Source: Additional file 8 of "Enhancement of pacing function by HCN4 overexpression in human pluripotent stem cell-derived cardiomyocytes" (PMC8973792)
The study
The authors insert the human HCN4 gene, which encodes a channel producing a pacemaker current, with EGFP into the AAVS1 locus of human induced pluripotent stem cells (iPSCs). They differentiate these into cardiomyocytes, purify them with glucose-free, lactate-containing medium, and study their spontaneous beating and pacing in vitro.

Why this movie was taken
It is one of three drug-response recordings of HCN4-overexpressing cardiomyocytes: no treatment, 10 µmol/L ivabradine (an HCN channel blocker), and this one, 1 µmol/L isoproterenol (a β-adrenergic stimulant). For beat counting, cells were plated at 1 × 10^5/cm² on laminin-fragment (iMatrix-511) coated plates, kept 4 days, and spontaneous beats counted over 15 s windows by optical microscope. Single panel, apparently transmitted light; no fluorescent marker is shown, and contraction is seen only as movement of the cell layer. The dark corners appear to be the edge of the microscope field. No clock or scale bar is visible; frame interval and time after drug addition are not stated.

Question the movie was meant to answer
How do these cardiomyocytes beat in the presence of isoproterenol, and at what rate?

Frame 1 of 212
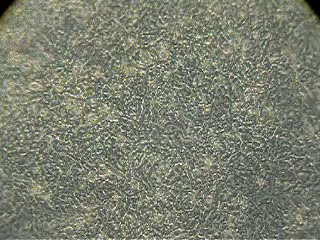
The cardiomyocytes form a dense, nearly continuous sheet on laminin, with no large cell-free gaps, so neighbours are close enough to couple electrically and mechanically. The bright, short, branching lines are probably cell borders and edges refracting light, and the paler rounded patches may be thicker or piled-up cells; individual cells and sarcomeres cannot be resolved.

In cardiomyocytes that beat on their own, inward current through HCN4 after each action potential, together with calcium released from the sarcoplasmic reticulum and extruded by the sodium-calcium exchanger, drifts the membrane to threshold. Calcium entry then triggers further release and contraction, and gap junctions can spread the beat from the fastest cells. These cells carry extra HCN4, which should strengthen that drift.

Isoproterenol tests whether the pacemaker can be accelerated: β-adrenergic receptors raise cAMP, which binds HCN4 directly and shifts its opening to less negative voltages, while protein kinase A boosts calcium cycling and speeds relaxation. A faster rate would therefore not point to HCN4 alone.

The drug is already present, but one still frame cannot show whether the sheet is contracting or at rest. Rhythm and synchrony must be read from coming displacements, and an absolute rate needs a time base.

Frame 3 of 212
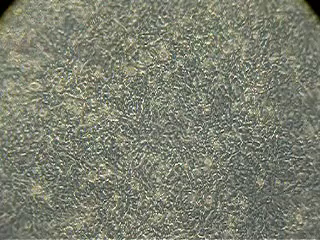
The cardiomyocyte sheet shows no clear contraction over these two frames. The longer cell borders and paler rounded patches keep essentially the same places and spacing, and no patch of cells draws together or gets stretched by its neighbours. The slightly crisper fine texture does not come with coherent movement, so it is more likely image processing or a small focus change than shortening.

This stillness probably means the cells are between beats, with calcium low in the cytosol and the pacemaker currents, which move no tissue, carrying the membrane back toward threshold. A brief hold near peak shortening would look just as still, because no resting position has yet been established for comparison. Such a short sample says nothing yet about the rate under isoproterenol. The positions seen here serve as the provisional reference for detecting the next contraction.

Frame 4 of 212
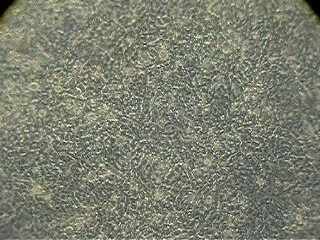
The cardiomyocyte sheet begins a contraction between frames 3 and 4. An oval cell and a rounded neighbour are drawn the same way, toward the near edge of the sheet, by roughly a tenth of the rounded cell's width. The long border beside them moves less, and the pale patches farther down the sheet have hardly moved yet. Well over half of the sheet shifts in this single step, several times more than it did between frames 1 and 3. A moving stage would carry everything together, so the uneven pull means some cells are shortening and tugging on others.

The quick departure from a position the cells had been holding suits the start of a twitch: an action potential has admitted calcium, the sarcoplasmic reticulum has probably released more, and the myofilaments are engaging. Only a return to the earlier position would confirm which end is rest. One movement cannot give a rate or show isoproterenol's effect.

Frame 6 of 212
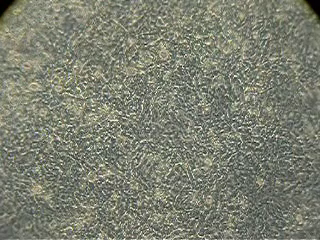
The cardiomyocytes reach peak shortening at frame 5 and are already relaxing at frame 6, which confirms the contraction that began at frame 4. The oval cell stays pulled toward the near edge at frame 5 and is about halfway back at frame 6, and its rounded neighbour starts to follow. The pale patches farther down the sheet move later and the opposite way, and are still displaced at frame 6. Opposite movements at the same moment cannot come from a shifting stage; they show cells that shorten pulling on and stretching others.

Contraction took about two frames from rest to peak. Relaxation begins when calcium is pumped back into the sarcoplasmic reticulum and extruded, so the myofilaments let go and the stretched cell contacts and laminin attachments probably help to pull the cells back. Protein kinase A, switched on through isoproterenol, should speed that reuptake, but one beat without an untreated comparison cannot show it.

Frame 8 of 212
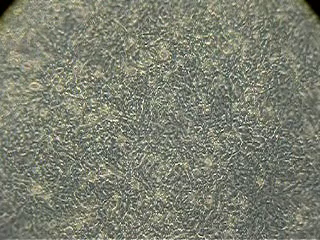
The cardiomyocyte sheet relaxes toward its resting position, so the first visible beat is nearly complete. From frames 6 to 8 the oval cell and its rounded neighbour move back from the near edge, and the pale patches farther down return in the opposite direction. At frame 8 most of the sheet lies close to where it was at frame 3, with about a third of the peak displacement left. The fine borders in the middle change pattern as part of this return, because the cells shift and probably thin slightly as they lengthen.

The return is slower than the two-frame contraction, as expected when force falls only as fast as calcium is removed and cross-bridges detach. Meanwhile the membrane should be repolarising, which opens HCN4 and starts the next drift toward threshold, though nothing here reports voltage. A single beat gives no interval, so isoproterenol's effect on rate cannot yet be read.

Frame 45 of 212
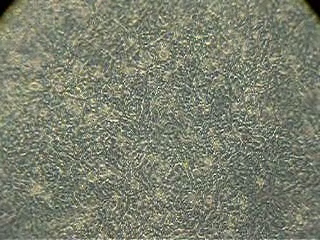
The cardiomyocytes beat regularly under isoproterenol, contracting five times in this interval, with peaks near frames 12, 20, 27, 34 and 42. The contractions start about 7.4 frames apart and repeat the same pattern of pulls: the oval cell and its rounded neighbour go toward the near edge and come back each time. In the last cycle the cells rest at about frames 39 to 40, shorten to a peak at 42 and are nearly relaxed again at 45.

The repeated time course, fast shortening followed by a slower return and a short pause, is that of a calcium-driven twitch. Its regularity suggests a steady pacemaker, in which HCN4 current and sodium-calcium exchange probably bring the membrane to threshold in a nearly constant time. With cAMP raised, both should act faster, but without a time base or an untreated comparison this interval cannot show acceleration. The cells return each time to nearly the same layout, with no gaps opening, so relaxation keeps up with the beat.

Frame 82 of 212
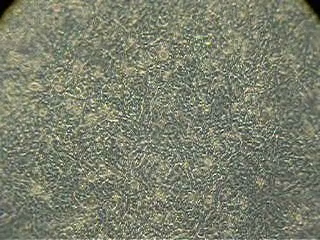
The cardiomyocyte sheet keeps beating at the same pace under isoproterenol, with five more contractions peaking near frames 49, 57, 64, 71 and 79. From frames 75 to 77 the cells are at rest; by 79 the oval cell and its rounded neighbour are drawn toward the near edge, and by 82 they have nearly returned.

Each beat shortens some patches while neighbouring patches lengthen by a similar amount, and the same patches do so every time. The sheet as a whole therefore hardly changes size. This fits cells anchored to a rigid base, where the stronger or earlier ones shorten at the expense of their neighbours; in other human stem cell-derived cardiomyocyte layers on glass or plastic, cells likewise shorten and lengthen side by side (PMC9299844). It also explains why the movement is small, mostly about a twentieth of a rounded cell's width. Adhesion to laminin and neighbours holds, and the full return each time gives no sign of the sustained shortening that severe calcium overload could cause. HCN4's share in the pace cannot be read from motion.

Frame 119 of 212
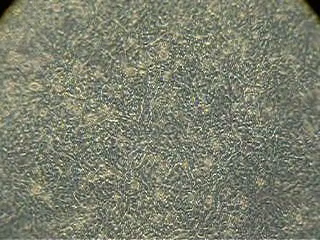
The cardiomyocytes continue their regular beat under isoproterenol, with five contractions peaking near frames 86, 93, 101, 108 and 116. In the last one the cells rest at 113 to 114, shorten over the next two frames and are nearly relaxed at 119; the sharpening and fading of outlines follows this movement. The size of the contractions is about the same as earlier, and no cells round up or detach.

A steady, quick rhythm without large movements agrees with other work: in human stem cell-derived cardiac sheets, isoproterenol raised the spontaneous rate about threefold without a significant change in contraction amplitude (PMC11666346), and in monolayers it shortened the contraction without a net gain in amplitude (PMC9299844). Cyclic AMP acting on HCN4 and on calcium cycling would alter mainly the timing of beats. Force may rise more than movement shows, because laminin and tense neighbours resist shortening, so amplitude here is a poor measure of inotropy.

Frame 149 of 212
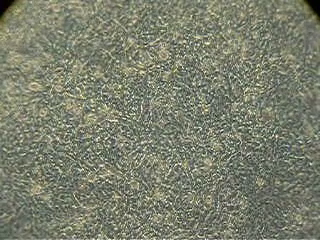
The cardiomyocytes contract four more times in this interval, peaking near frames 123, 131, 138 and 146, still about 7.4 frames apart. The cells rest at frames 143 to 144, reach peak shortening at 146 and are nearly back at 149. The border above the rounded cell in the middle of the sheet sharpens and softens within that beat, so the change belongs to contraction and relaxation.

No beat is dropped and no extra one intrudes, so one pacemaker rhythm governs the visible sheet. Gap junctions probably carry it, because patches across the sheet move together to within about one frame. Strong β-adrenergic stimulation can load the sarcoplasmic reticulum enough to release calcium between beats and cause early contractions; none is seen here. The resting layout is recovered after each beat, with no progressive shortening or detachment. The rhythm itself cannot separate faster HCN4 current from faster calcium cycling.

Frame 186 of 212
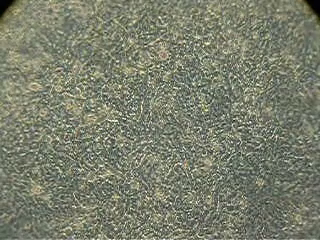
The cardiomyocytes contract five more times under isoproterenol, peaking near frames 153, 160, 168, 175 and 183, without a pause or a change in interval. The last beat can be followed closely. The sheet is still at rest at frames 180 to 181; by 182 nearly half of it has begun to move, and at 183 most of it is at peak shortening, with the oval cell and its rounded neighbour drawn toward the near edge. The neighbour blurs as it is pulled, and its outline recovers by frames 185 to 186 as the cells relax.

Near-simultaneous onset across the sheet fits electrical coupling: calcium release is triggered almost together, then reuptake lets the cells lengthen over about three to four frames. The relaxed phase before the next beat lasts only one or two frames, so there is little spare diastole at this rate. The cells still return close to their resting layout, so calcium removal keeps pace. Whether cAMP acting on HCN4 sets this interval cannot be told from motion.

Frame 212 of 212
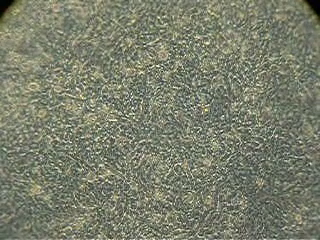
The cardiomyocyte sheet is still beating when the recording ends. Contractions peak near frames 190, 198 and 205, the cells relax and rest at 210 to 211, and at frame 212 part of the sheet has already begun the next one. Over the whole recording this makes 28 complete contractions and the start of a 29th, one every 7.4 frames, with intervals varying by only a few per cent, about what the coarse sampling alone would give.

The last contractions are no weaker than the first, so the cells show neither fatigue nor progressive failure to relax under isoproterenol. The whole sheet drifts slightly and evenly in its resting position, unlike the uneven pulls of a beat, so this is probably the dish moving and not lasting shortening.

The frames give a rhythm but no absolute rate. Even a measured acceleration over untreated cells could come from cAMP acting on HCN4 or from faster calcium cycling; testing isoproterenol with ivabradine, and in cells without added HCN4, would help separate them.

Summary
The cardiomyocyte sheet beats regularly from start to end under isoproterenol. It makes 28 complete contractions, the first peaking at frame 5 and the last at frame 205, and is starting a 29th at frame 212. Each beat takes about two frames to shorten and about four to relax, with a rest of one or two frames. Movements are small, mostly about a twentieth of a rounded cell's width and about a tenth at the oval cell. Some patches shorten while their neighbours lengthen, in the same pattern every time, and all return to nearly the same layout.

In each beat, HCN4 current and sodium-calcium exchange probably carry the membrane to threshold, calcium release drives shortening, and reuptake lets the cells relax. Isoproterenol, through cAMP, should speed the first steps by acting on HCN4 and calcium cycling, and protein kinase A should speed relaxation. The sheet does not detach, gape or shorten progressively; it only drifts slightly as a whole. Times are frame numbers, since no clock is given.

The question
With isoproterenol present, the cells beat once every 7.4 frames, intervals varying by about 3%, with no pause, extra beat or drift in rate. Vibration or compression does not explain this: the edge of the microscope field stays still while different patches of the sheet move in opposite directions. The companion recordings show the same kind of twitch every 13.4 frames without treatment and every 19.7 frames with ivabradine. If all three share one frame interval, isoproterenol cells beat about 1.8 times as fast as untreated cells and 2.7 times as fast as ivabradine cells. An absolute rate needs the frame interval. If each clip spans one 15 s counting window, which I am only assuming from their similar lengths, the rates would be roughly 114, 60 and 43 beats per minute. One recording per condition, in which the same cells cannot be followed, does not show how much of the difference HCN4 carries.

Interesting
1. Patches across the sheet move together to within about one frame, and the rhythm is steady. One dominant pacemaker site, spreading through gap junctions, may drive the visible cells. Confidence is high for regularity, moderate for synchrony and low for a single site, because conduction could cross the field within a frame. Fast voltage or calcium imaging, with and without a gap-junction blocker, would test it.

2. Shortening patches are balanced by lengthening ones. Cells on a rigid base probably pull against one another, as reported in other human stem cell-derived cardiomyocyte layers (PMC9299844), so displacement understates force. Confidence is high for the pattern and moderate for the cause. Plating the same cells on a soft gel, or traction force microscopy, would test it.

3. The sheet takes about 1.7 frames to relax halfway from peak, against about 4.2 in the untreated recording and 3.3 with ivabradine. Protein kinase A may be speeding calcium reuptake, although a faster rate alone also shortens contraction. Confidence is low to moderate, because the fields differ and the shared frame interval is assumed. Pacing untreated and treated cells at one rate, with calcium imaging and SERCA inhibition, would separate these.

4. No marked alternation of strong and weak beats is seen, although isoproterenol induced it in other human cardiac sheets (PMC11666346). These cells may empty and refill their calcium stores fully each beat. Confidence is low, since sampling at 7 to 8 frames per beat would hide or mimic a small alternation. Faster recording would settle it.

